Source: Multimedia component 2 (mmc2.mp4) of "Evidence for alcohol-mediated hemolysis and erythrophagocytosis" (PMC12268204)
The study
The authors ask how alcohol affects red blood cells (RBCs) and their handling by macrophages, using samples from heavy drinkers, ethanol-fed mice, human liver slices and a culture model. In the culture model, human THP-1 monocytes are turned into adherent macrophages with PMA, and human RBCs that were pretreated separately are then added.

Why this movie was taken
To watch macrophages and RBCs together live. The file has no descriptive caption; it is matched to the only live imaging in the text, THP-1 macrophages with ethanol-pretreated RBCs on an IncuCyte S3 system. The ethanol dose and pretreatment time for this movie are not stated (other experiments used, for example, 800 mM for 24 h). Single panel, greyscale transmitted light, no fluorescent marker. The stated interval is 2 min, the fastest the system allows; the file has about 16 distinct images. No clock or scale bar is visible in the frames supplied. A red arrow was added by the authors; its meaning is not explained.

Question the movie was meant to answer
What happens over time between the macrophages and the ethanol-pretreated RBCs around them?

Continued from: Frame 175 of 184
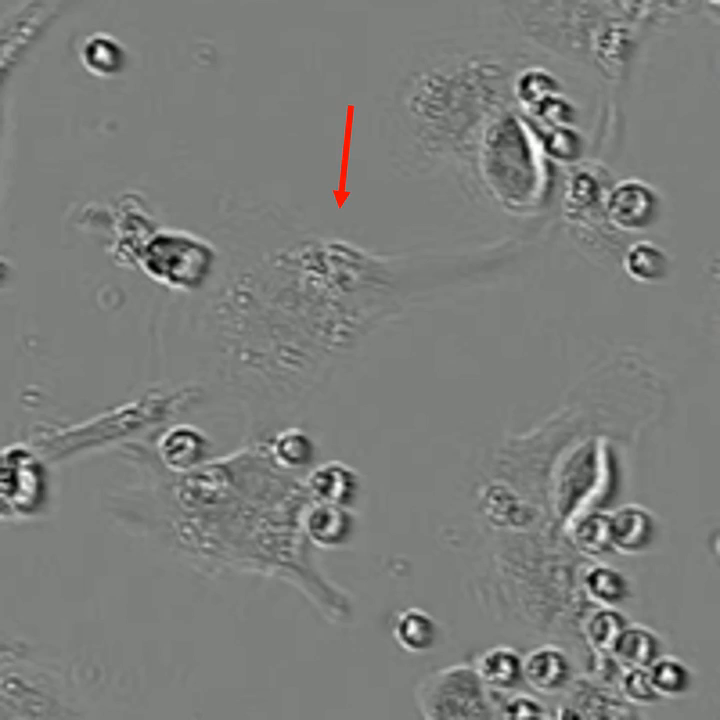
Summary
PMA-differentiated macrophages sort the ethanol-pretreated RBCs around them, retaining a few by local adhesion while most shift or regroup. The file holds six acquisitions, first appearing at frames 1, 32, 63, 93, 124 and 155; the frames between repeat one of them or replay an earlier one. At the stated 2-minute interval they span about 10 minutes, if they are consecutive.

The arrowed RBC stays at its macrophage's margin through the first three acquisitions (nominally 0–4 min), moving by less than a third of its diameter per step while its free neighbours are replaced. At about 6 min (frame 117) it has slid by two thirds of a diameter and its inner side merges with granular cytoplasm. By about 8 min (frame 146) it is no longer visible, and the macrophage's broad lamella has narrowed, probably by actomyosin contraction, to a process reaching the granular cell beside the upper macrophage. That process persists at about 10 min (frame 175), when the RBC is still absent. Meanwhile, a round, coarse-filled cell moves away from a rounded neighbour, drawing out a beaded strand that is lost from the neighbour's side between 4 and 6 min; it then moves off from the anchored tip of a lengthening process. It is probably a living phagocyte. Binding and detachment normally compete before actin-driven engulfment; here only the binding is well supported.

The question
The movie answers partly. Macrophages hold some ethanol-pretreated RBCs at their surfaces while others exchange: frames 1, 32 and 63 show the arrowed RBC retained, and one RBC keeps its place at the lower macrophage's flank in all six acquisitions without being ingested. Frames 117 and 146 fit uptake of the arrowed RBC, which blends into the granular region and then disappears within one interval. That is fast enough for a phagocytic cup, since Fcγ-receptor cups can take in human RBCs in 2–3 min, while sinking through complement receptor 3 takes 10–25 min [PMC7948798]. However, no cup closes visibly, no clear phagosome follows, and detachment or lysis between images remains possible. Most visible RBCs are not ingested. Without untreated RBCs in this movie, nothing shows that ethanol caused the binding or loss.

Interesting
1. The two-abreast RBC crowd at the upper macrophage becomes a single file (frame 63) and is mostly gone by frame 117, within two intervals. Ethanol-altered membranes might stick to each other, but fluid motion could align them. Confidence is low. Compare untreated RBCs under controlled flow, with annexin V labelling of phosphatidylserine.

2. The upper macrophage's bright ridge sharpens about 1.5-fold in contrast between frames 117 and 146, just as the arrowed macrophage's lamella toward it narrows. The connected cells may contract together, thickening one and retracting the other. RBCs gather near this ridge and the right-hand macrophage's ridge, which may concentrate receptors or simply trap them. The coincidence is moderately certain, its cause and role speculative. Image actin and phagocytic receptors in three dimensions, inhibit myosin II, and add inert beads.

3. The coarse-filled cell and its rounded neighbour separate from about 2.7 to 5 RBC diameters by frame 63 with a strand drawn between them. From frame 117 the coarse-filled cell's process ends where that strand had reached. The strand may have released from the neighbour and become an anchored tail, or the cell may be gripping membrane left behind. The separation and anchor are fairly secure, the link a guess. Label the two cells' membranes differently, image faster, and inhibit myosin II to test whether contraction sets the process length.

